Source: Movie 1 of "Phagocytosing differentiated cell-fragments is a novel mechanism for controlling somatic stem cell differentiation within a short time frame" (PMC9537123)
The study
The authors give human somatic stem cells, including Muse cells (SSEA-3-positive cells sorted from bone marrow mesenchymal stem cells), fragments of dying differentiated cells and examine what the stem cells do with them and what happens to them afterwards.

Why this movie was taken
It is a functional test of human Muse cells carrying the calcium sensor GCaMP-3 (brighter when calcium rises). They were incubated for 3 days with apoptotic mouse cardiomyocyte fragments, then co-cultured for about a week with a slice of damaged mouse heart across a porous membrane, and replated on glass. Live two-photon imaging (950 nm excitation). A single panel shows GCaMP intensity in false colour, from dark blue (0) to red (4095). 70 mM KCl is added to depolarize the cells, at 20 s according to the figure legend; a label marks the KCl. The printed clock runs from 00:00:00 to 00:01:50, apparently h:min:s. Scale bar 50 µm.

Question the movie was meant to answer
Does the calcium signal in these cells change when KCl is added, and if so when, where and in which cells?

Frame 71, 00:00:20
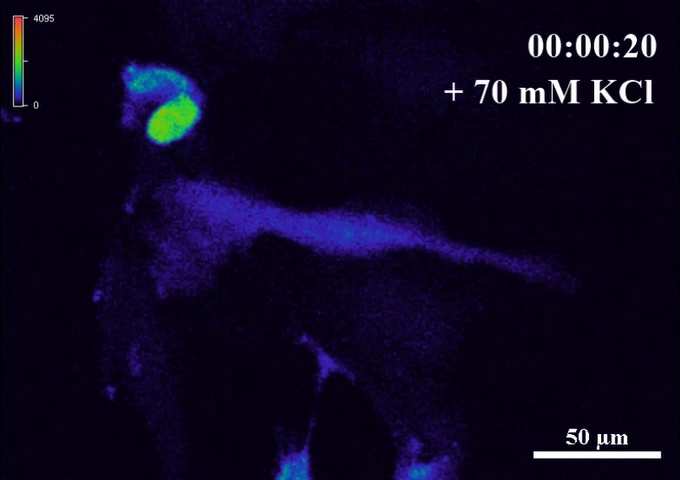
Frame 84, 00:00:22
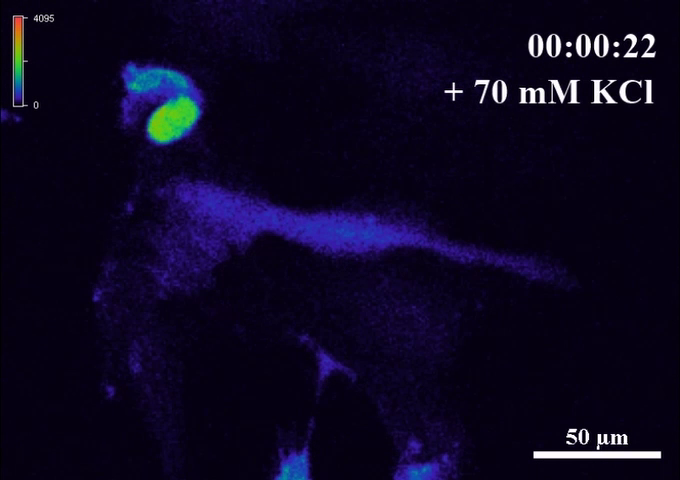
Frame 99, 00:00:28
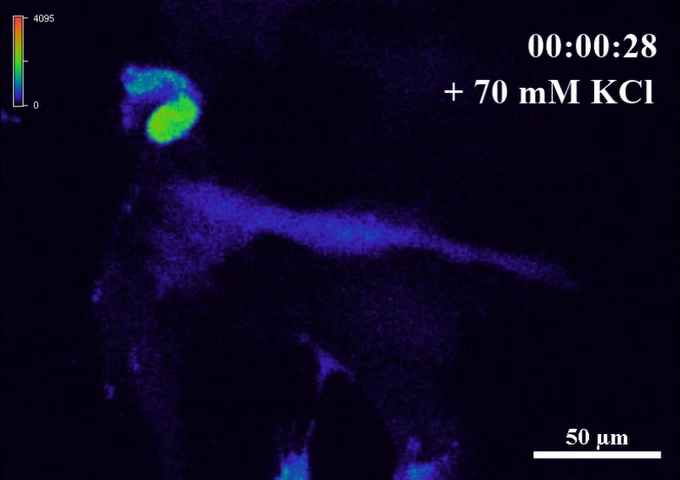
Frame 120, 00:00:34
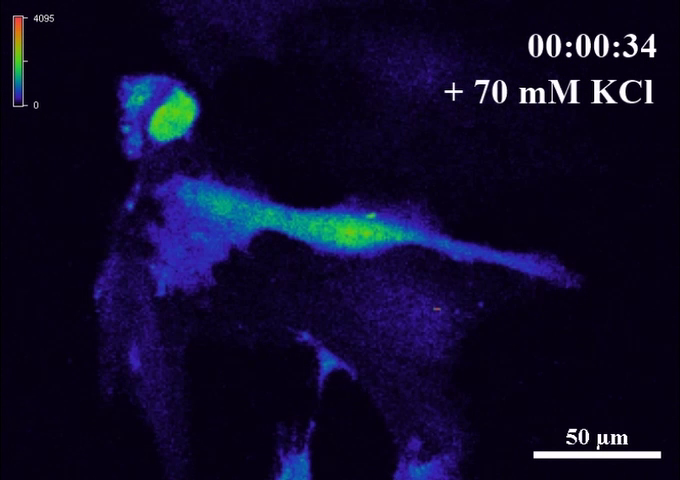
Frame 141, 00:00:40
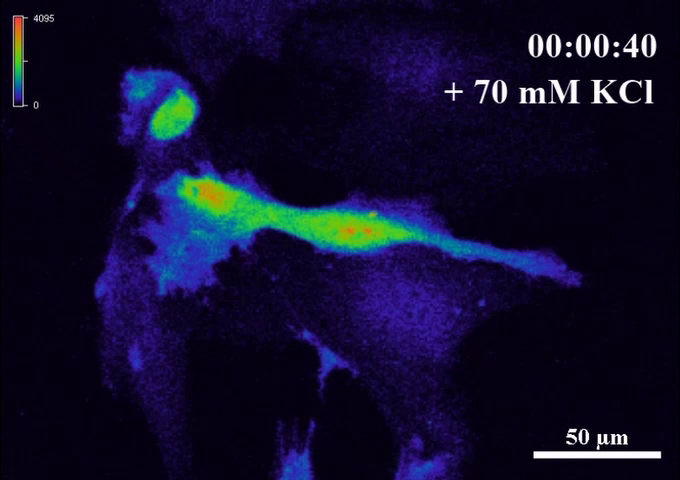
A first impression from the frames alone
Calcium onset coincides with a physical disturbance of the cells. Seen: there is no change for about 10 s after the label. Then, in the same 2 s step, the calcium rise begins, the crescent is redrawn and small shifts start. Inference: the rise is time-locked to arriving fluid, so KCl depolarization is not the only candidate. From established knowledge, flow, osmotic change and released ATP can raise calcium in mesenchymal cells without voltage-gated channels. If the KCl was added on top of normal medium, osmolarity also rose. A shared onset cannot separate these causes.

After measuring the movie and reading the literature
Calcium rise begins as one cell is displaced
In this one movie without a control for the act of adding solution, the calcium signal in flat stem cells starts to rise in the same two-second step in which one rounded, probably loosely attached cell is suddenly pushed out of shape, so the potassium and the arriving fluid cannot be told apart by timing.

What is missing comes first: no vehicle, isosmotic, blocker or naive-cell calcium record was found in the paper or supplement as searched, and no other supplied movie repeats the test. The cause of the rise is therefore untested. What can be checked is timing, in one movie with one addition.

The movie holds 56 images, 2 s apart. After the KCl label at 20 s the signal stays flat through 28 s. Outside the rounded cell at upper left, 0 of 232 tiles have risen at 28 s, 132 at 30 s and 217 by 34 s. Dim areas cross the threshold later, perhaps only because they are dim. In the 28-to-30 s step the outer part of the rounded cell shifts by about 6 um, the largest of 55 steps, while its bright oval stays within 0.2 px. It is held for three images and partly returns. Spread cells do not jump; slow shifts of up to about 3 um begin at about 30-32 s, over a small earlier drift. The reader's observation is confirmed, with the abrupt disturbance limited to one cell.

I infer that solution reached the field at about 28-30 s and pushed this cell. Three results limit that. The cell never fully recovers its shape; a slight movement at 28 s is too weak to show that displacement came first; and sharpness falls in two places from 34-36 s, so later values may include a focus change. Two bottom regions rise briefly and then fall below baseline. Active contraction of the rounded cell remains possible.

Does shared timing argue against depolarization? No. Arriving fluid delivers potassium, force and perhaps extra osmolarity together. Outside evidence leans towards potassium. Mesenchymal stem cells under strong flow rise about 1.5-fold in about 40% of cells, against 3- to 14.5-fold and sustained here, though indicators differ and my values come from inverted false colour. Uninduced human marrow cells given KCl by buffer replacement showed no net change. On the other side, handling-evoked ATP release is a recognised problem, and marrow stromal cells are listed among those affected.

Fig. 1E already plots the delay, without discussion in the passages read. The displaced cell is not mentioned. What is new is one visible instance of a known confound, not a mechanism. The deciding test is the same volume of vehicle with a tracer, then isosmotic high potassium, each with and without an L-type blocker, in fragment-fed and naive cells.

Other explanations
1) Flow or shear, directly or through released ATP, drives most of the rise. For: same 2 s step; MSCs have TRPV4-dependent flow responses; bone marrow stromal cells are listed as releasing ATP under flow. Against: size and persistence; no response of uninduced cells to exchange for KCl. About 12%. Needs a vehicle addition and apyrase or a TRPV4 blocker: not done.
2) Hyperosmotic effect, if KCl was added on top of medium (Methods passages do not say). For: gradual non-rigid shifts from about 30 s; incomplete return of the crescent. Against: the large step reverses in part. About 8%. Needs isosmotic KCl: not done.
3) The rounded cell contracts actively, without a push. For: it never returns fully; the order is not established. Against: no calcium rise in its oval, abrupt step and partial reversal. About 15% for that cell; likely a contributor to the slow shifts of attached cells.
4) Focus or stage change produces the rise. For: some sharpness loss from 34-36 s; bottom regions rise then fall. Against: this comes after onset; oval and main cell do not jump; rise up to 14.5-fold with different time courses. As the main cause <3%, though it may distort later values.
5) Splice or codec artefact. Against: regular holds, continuous clock, steady values within holds. <2%.

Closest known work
Nearest: PMC5610203 (opened), a review warning that rinsing and medium changes release ATP and activate purinoceptors in cultured cells, listing bone marrow stromal and mesenchymal stem cells. Same: the confound. Left as new: only this one visible instance, in Muse cells during a KCl test.
PMC5830574 (opened): MSC calcium rises 1.4-1.5-fold under 1 Pa oscillating flow, first peak about 18 s, lost with a TRPV4 antagonist. Same: mechanically evoked MSC calcium. Differs: no KCl; smaller and rarer.
PMC4190371 (opened): 50 mM KCl by buffer replacement on human BM-MSCs; induced cells respond, uninduced do not; authors note conflicting reports. Same: the KCl test, with the naive control missing here. Differs: neural induction, no movement measured.
PMC7711227 (opened by keyword): review of elevated K+; the passage read mentions osmotic effects only at very high K+.

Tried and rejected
"Every dim cell rises in the same frame": narrowed, since only 132 of 232 tiles pass 5 SD at 30 s. "Movement comes before calcium": dropped as evidence; the 26->28 s step ranks 5th of 55. First region boxes were offset about 36 px (a check values unused; redone). Red streaks as drifting debris: only three found (30, 34, 108 s), too few. Scan-line test for arrival: gradient 1.77 to 1.53 at 30 s persists at 32 s (2.91 to 2.45), so it reflects cell regions. Saturation: no main-cell pixel above 3950 at onset; some at 44-64 s, so peaks there are lower bounds.

